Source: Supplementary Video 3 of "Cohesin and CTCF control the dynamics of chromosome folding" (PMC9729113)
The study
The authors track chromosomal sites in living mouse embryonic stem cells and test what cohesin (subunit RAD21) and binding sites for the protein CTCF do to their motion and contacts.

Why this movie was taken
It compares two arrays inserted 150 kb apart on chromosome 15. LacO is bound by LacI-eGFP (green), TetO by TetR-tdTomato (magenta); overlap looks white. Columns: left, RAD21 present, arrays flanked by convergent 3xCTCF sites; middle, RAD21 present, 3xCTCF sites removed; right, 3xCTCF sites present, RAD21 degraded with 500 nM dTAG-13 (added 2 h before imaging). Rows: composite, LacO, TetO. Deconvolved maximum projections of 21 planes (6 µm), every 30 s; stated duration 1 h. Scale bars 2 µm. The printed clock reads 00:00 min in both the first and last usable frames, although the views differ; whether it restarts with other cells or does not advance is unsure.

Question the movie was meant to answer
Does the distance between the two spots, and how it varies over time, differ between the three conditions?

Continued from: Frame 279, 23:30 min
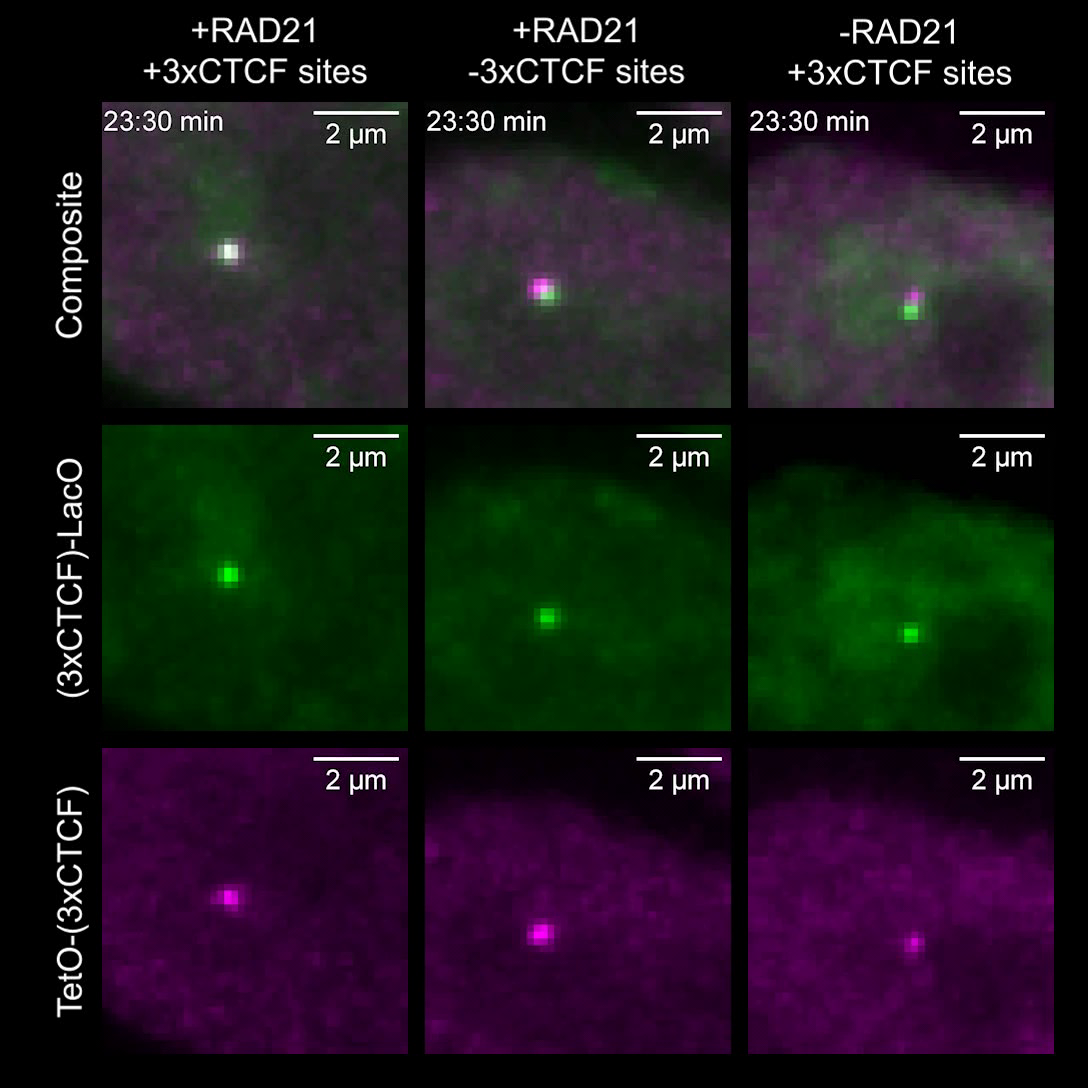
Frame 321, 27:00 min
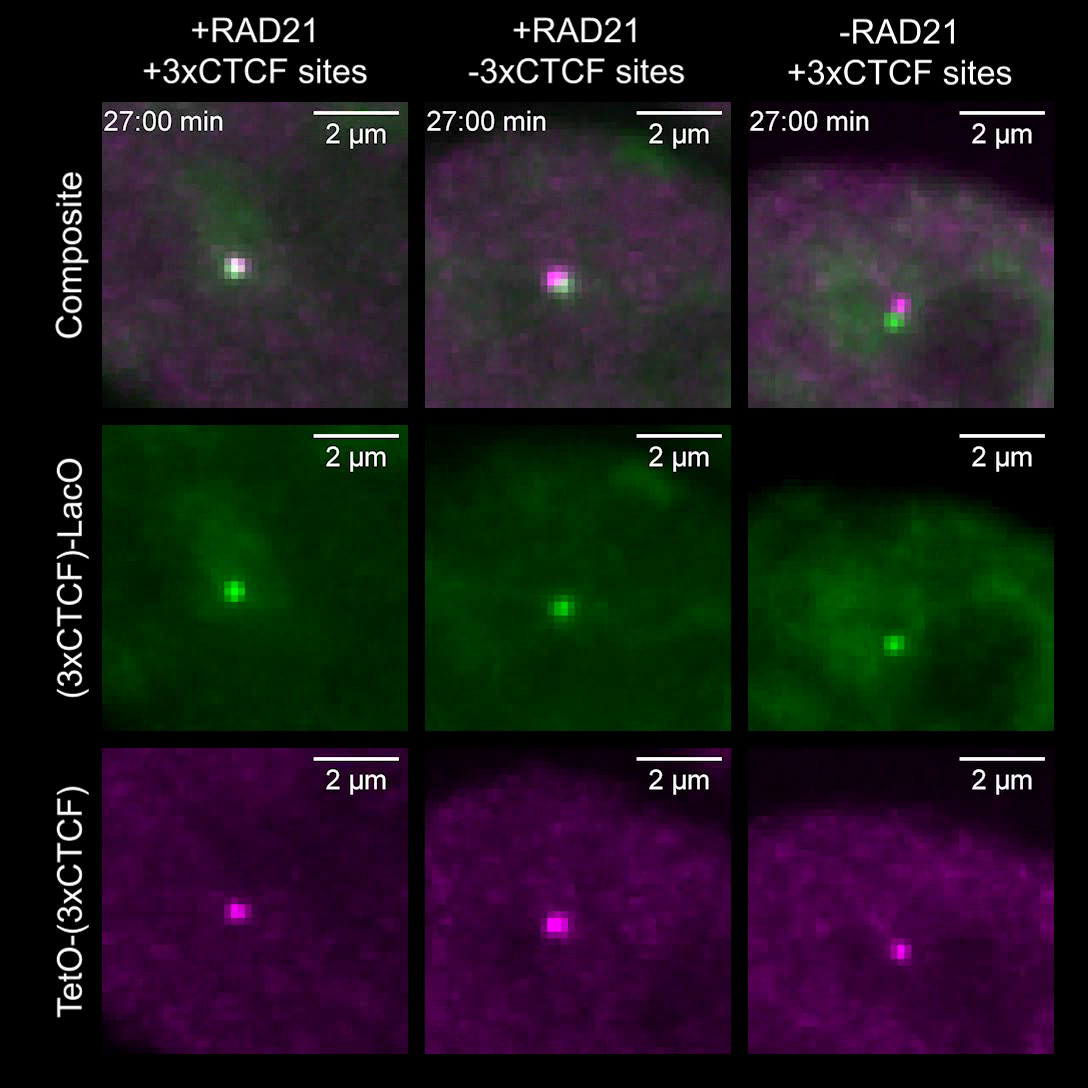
The RAD21-depleted fibre stays mostly open, but its separation wavers rather than growing. The arrays part to about 0.5–0.6 µm at 24:00–24:30, TetO elongating at the second point, narrow to about 0.3 µm at 25:00, approach to just over 0.2 µm at 26:30 and end near 0.4 µm. TetO is compact and bright at 25:00 and 27:00, so this gap is not just an artefact of weak signal. No sampled moment shows the arrays coinciding, as they did before 16:30, suggesting that thermal motion samples both close and open states slowly when cohesin is not reeling the fibre in.

With cohesin but no CTCF sites, the pair holds at about 0.15–0.3 µm while TetO stretches at 24:00–24:30 and compacts again. Extrusion could restrain such excursions without a fixed anchor.

With both, the arrays stay within about 0.1 µm as they shift together. This extends the tightest and least variable separation of the three, as a stalled loop would give, though the difference from the cell without sites is close to the measurement limit.

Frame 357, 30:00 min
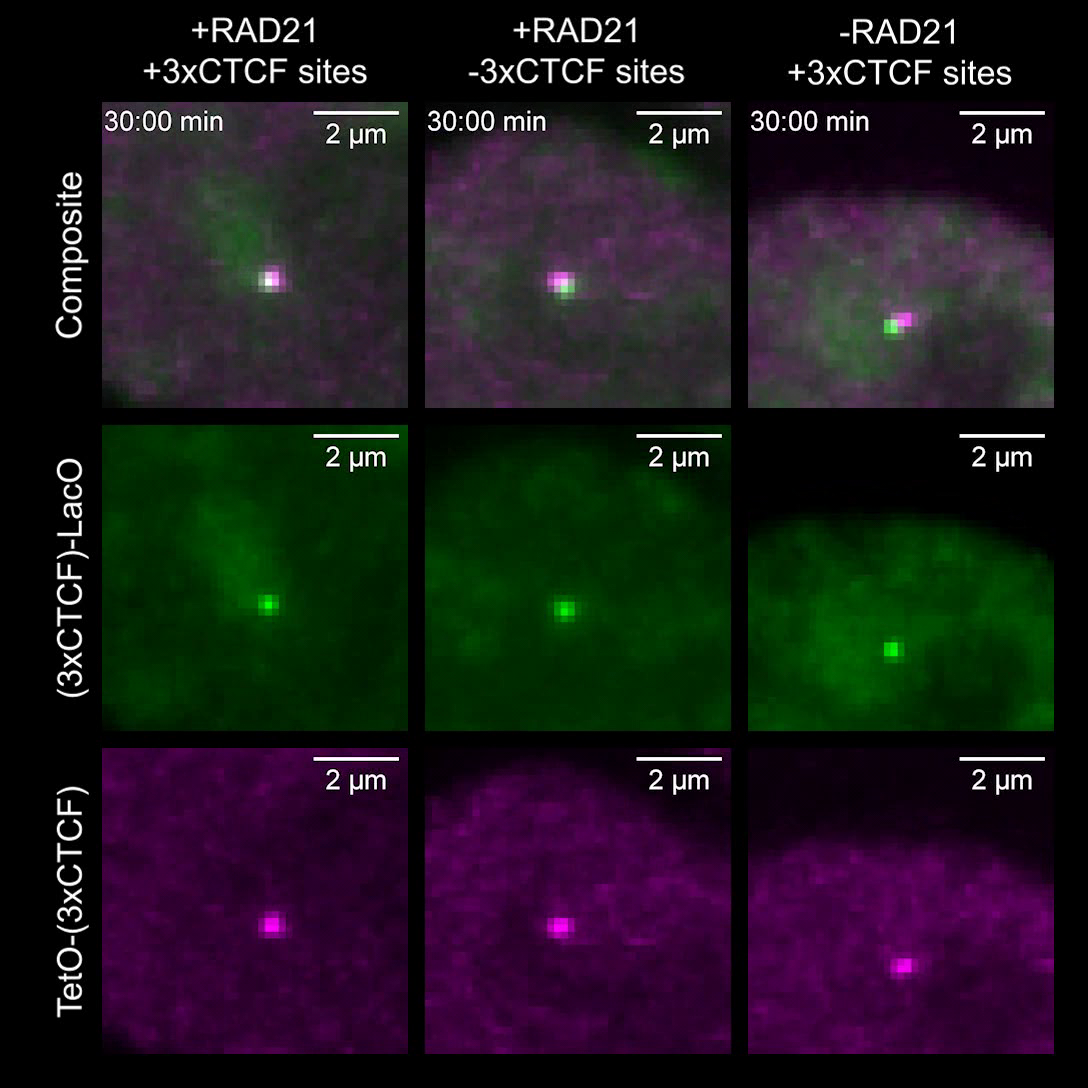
The RAD21-depleted fibre comes back toward closure after its long open spell, so that opening was a slow excursion and not a permanent separation. The gap falls from about 0.4 µm to 0.3 µm within 30 s, holds near there until 28:30, narrows to just over 0.2 µm at 29:00–29:30, then returns to about 0.3 µm. TetO is faint at the closest point, so contact is uncertain. In the last minute LacO moves more than TetO and the pair turns, as expected of two loci jostled thermally on unextruded chromatin.

With cohesin but no CTCF sites, the arrays stay within about 0.1–0.25 µm, again compatible with extrusion keeping the segment compact without a fixed anchor.

With both, the locus travels almost 0.9 µm, partly with its surroundings, yet the arrays stay within about 0.2 µm. Such shared movement fits a held loop, but the two cohesin-containing cells are indistinguishable in separation here.

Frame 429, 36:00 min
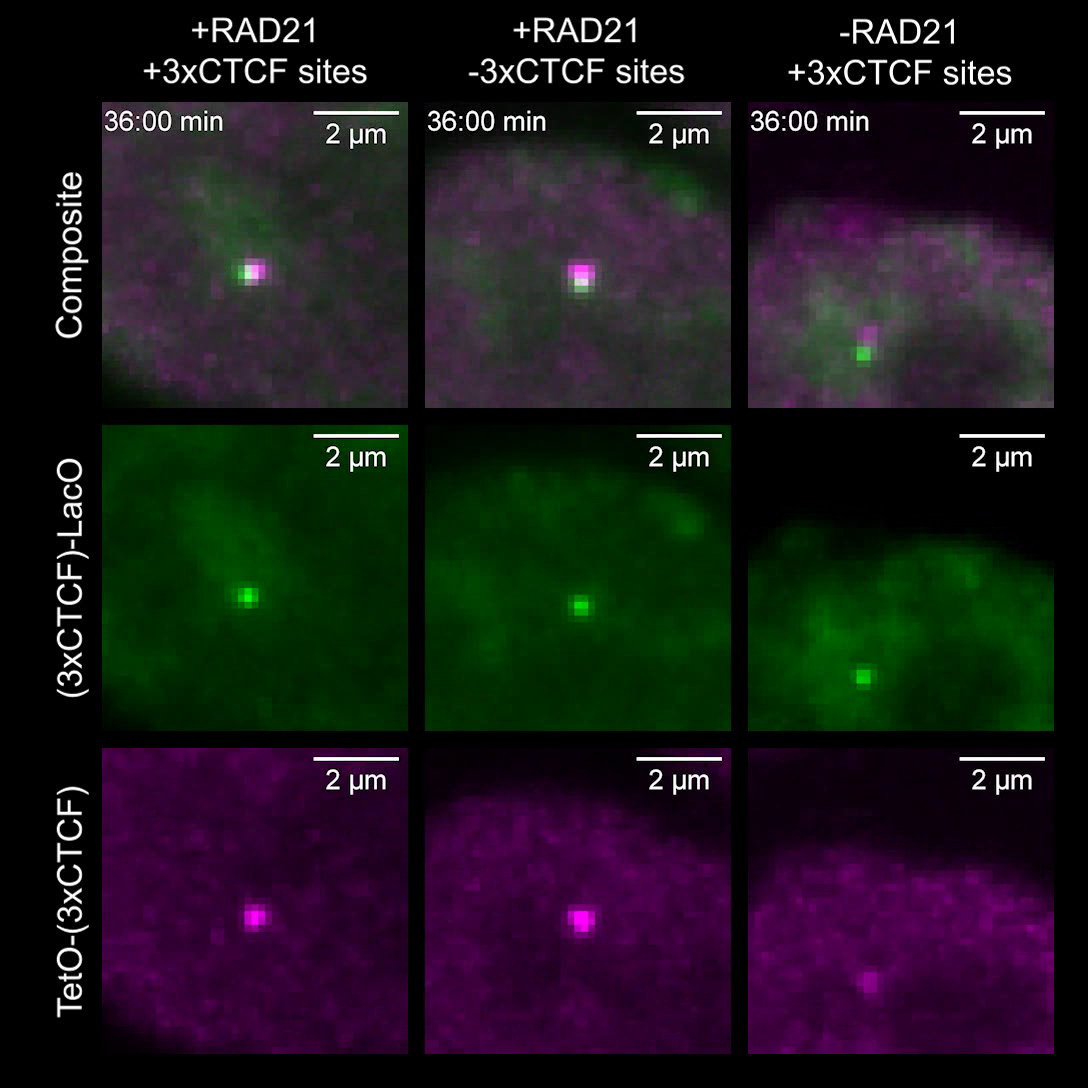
The RAD21-depleted fibre reopens instead of completing the closure that seemed to begin before 30:00. Its arrays part from about 0.3 µm to nearly 0.7 µm at 30:30, where TetO is faint, then stay between about 0.35 and 0.6 µm to the end of the interval. TetO is compact at 33:00 and 34:30, at about 0.5 and 0.6 µm away, so the opening is real. The direction between the ends wobbles, but TetO stays on the same side of LacO. An unextruded polymer wandering around an open state would do this, with nothing visibly pulling the arrays together.

With cohesin but no CTCF sites, the gap sits near 0.2–0.35 µm, widest at 31:00. Extrusion may limit opening, but no close hold is seen.

With both, the arrays stay within about 0.2 µm and nearly coincide at 34:00. They move as one when the locus jumps about 0.6 µm at 31:30 and comes most of the way back 30 s later, partly carried by its surroundings. That suits a loop held by cohesin at CTCF, though the gap at 36:00 matches the cell without sites.

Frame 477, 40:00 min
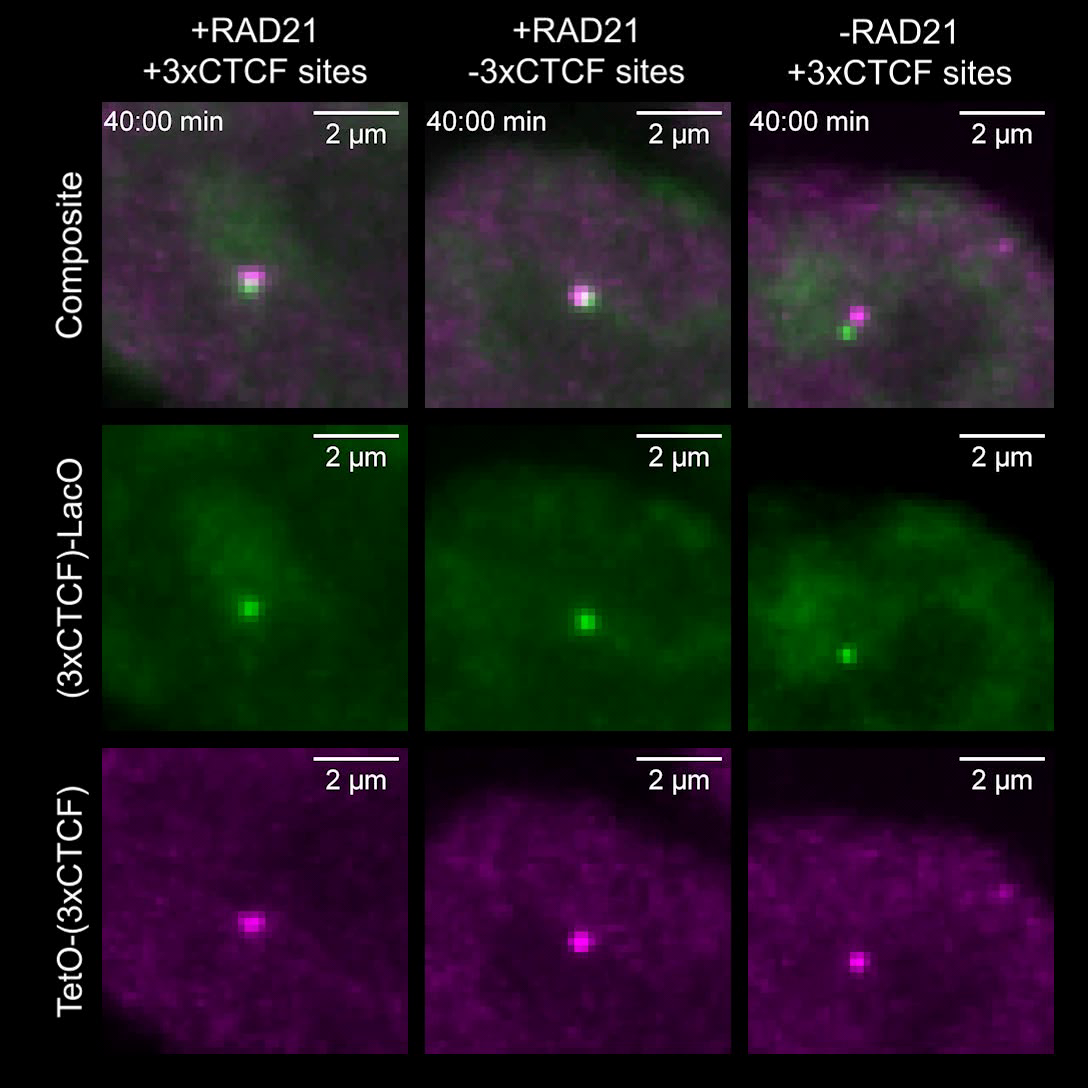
The RAD21-depleted fibre makes another partial approach and then reopens, so it still seems to wander around an extended conformation with nothing reeling it in. Its arrays draw together from about 0.5 µm to just over 0.2 µm at 37:30, then part to nearly 0.5 µm at 40:00 as the pair turns. TetO is compact and bright at 39:30 and 40:00, making these some of the more secure measurements of the open state. A fainter TetR-rich speck near the nuclear edge appears only at 40:00 and has no LacI partner, so it is probably nuclear background.

With cohesin but no CTCF sites, the segment tightens to about 0.15–0.2 µm at 38:00, loosens to 0.3 µm at 39:00 and closes to about 0.15 µm by 40:00. Extrusion could produce such short-lived compaction without anchors.

With both, the arrays stay within 0.1–0.2 µm, reaching about 0.25 µm only at 39:30, and TetO keeps to one side of LacO. At 40:00 this pair is no closer than the one lacking sites; only cohesin loss stands out here.

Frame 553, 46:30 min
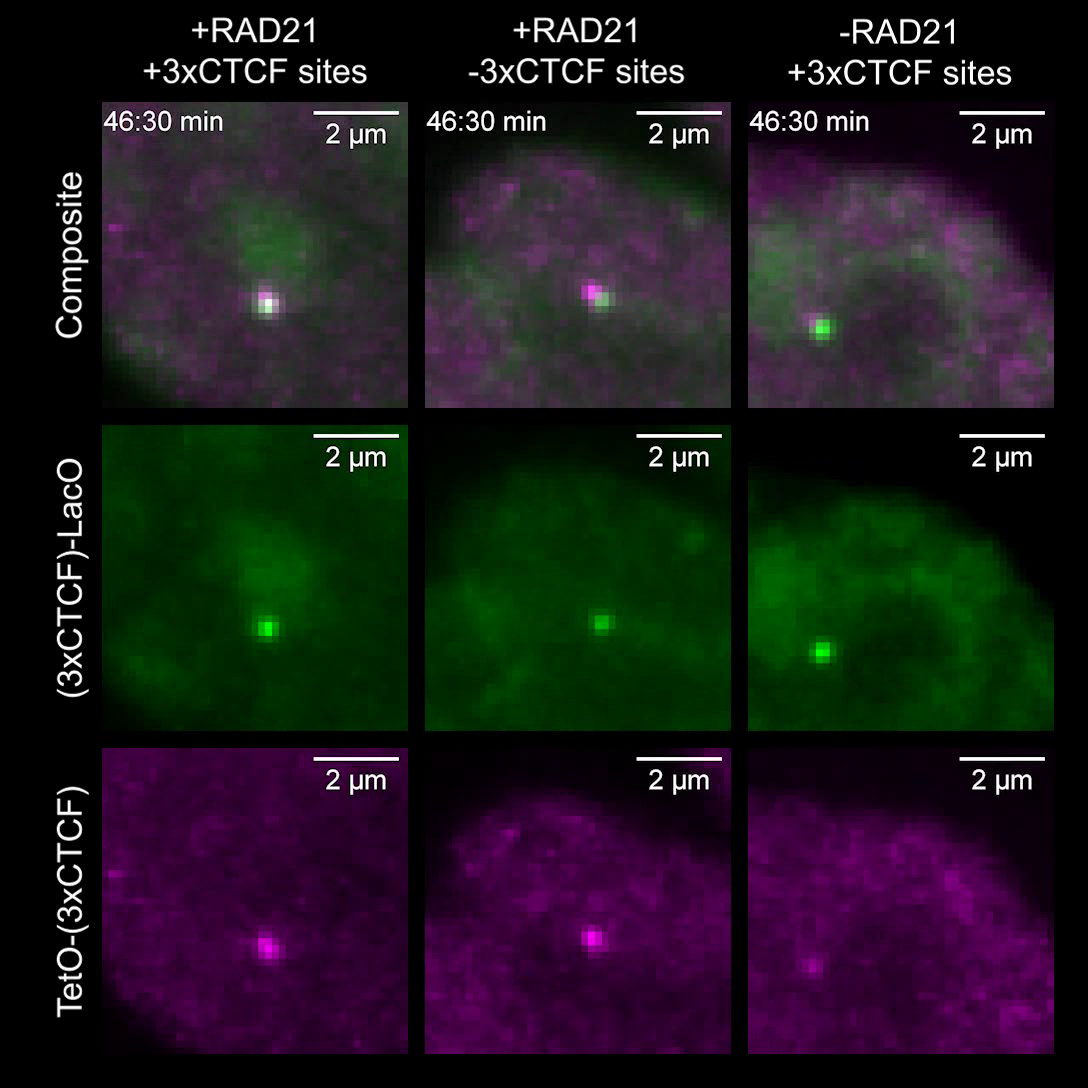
The RAD21-depleted fibre folds back to a close configuration after more than 20 min spent mostly open. Its arrays remain about 0.4 µm apart until 41:30, then draw within 0.2 µm by 42:00, reopen to 0.35 µm at 42:30 and are close again at 43:00, with TetO compact enough to trust. The fibre therefore flickers between states, and the gap then wavers between about 0.15 and 0.3 µm until TetO becomes too faint at 46:00 to place. Thermal motion could bring the ends together this quickly, although residual cohesin cannot be excluded; the extended state was long-lived but reversible.

With cohesin but no CTCF sites, the close spacing at 40:00 gives way within 30 s to about 0.35 µm, and the segment reaches its widest opening so far, about 0.45 µm, at 42:30. It narrows to 0.2–0.3 µm by 44:30, with TetO staying on the same side of LacO and stretching briefly at 45:30. Any extruded contact is probably brief here.

With both, the arrays travel about 0.6 µm, partly with their surroundings, yet stay within about 0.2 µm and mostly nearer 0.1 µm, as a CTCF-anchored loop would. The contrast at 40:00 therefore shifts: the anchored pair now stands out, while the other two end similarly apart.

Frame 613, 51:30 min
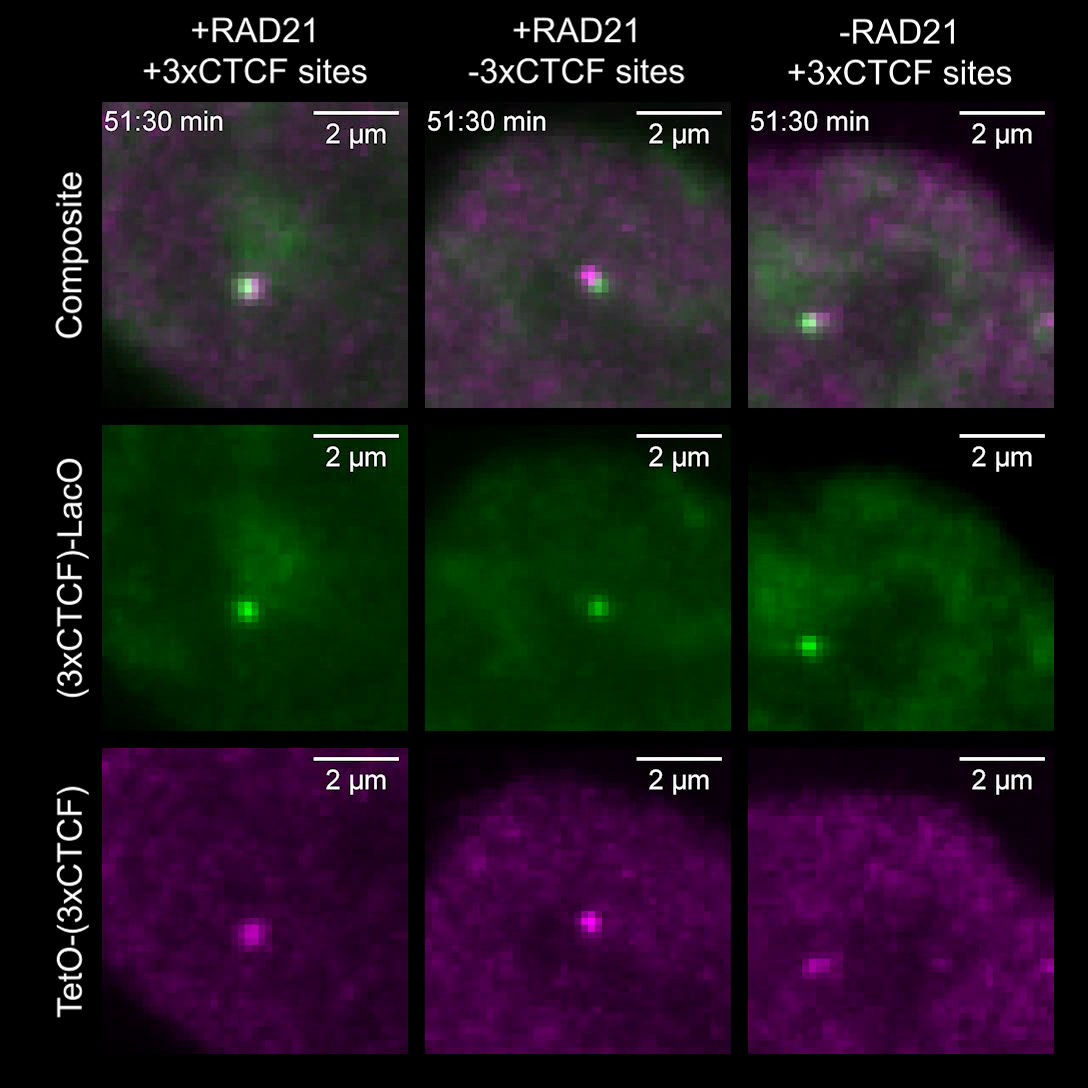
Cohesin without the engineered CTCF sites now allows a closer spell that lasts for minutes rather than an instant. The arrays in that cell tighten from about 0.3 µm at 46:30 to roughly 0.1 µm from 47:00 to 49:30. The pair then reopens to about 0.25 µm at 50:00, when TetO is already weaker. LacO almost disappears at 50:30, probably because the locus left focus, and the gap is still near 0.25 µm at 51:30. Extrusion with nothing to stall it could produce this reversible compaction, but thermal motion could too.

The RAD21-depleted fibre also approaches, to about 0.15 µm at 49:00–49:30 and 0.1 µm at 50:00, with TetO compact and bright. It reopens to nearly 0.4 µm by 50:30, then closes to about 0.2 µm at 51:00 as TetO swings to another side of LacO, as expected of a freely wandering polymer.

With both, the arrays stay within about 0.15 µm while travelling some 0.6 µm together, partly with the nucleus. Close approach occurs in all three cells; only here does it persist, consistent with a CTCF-anchored loop.

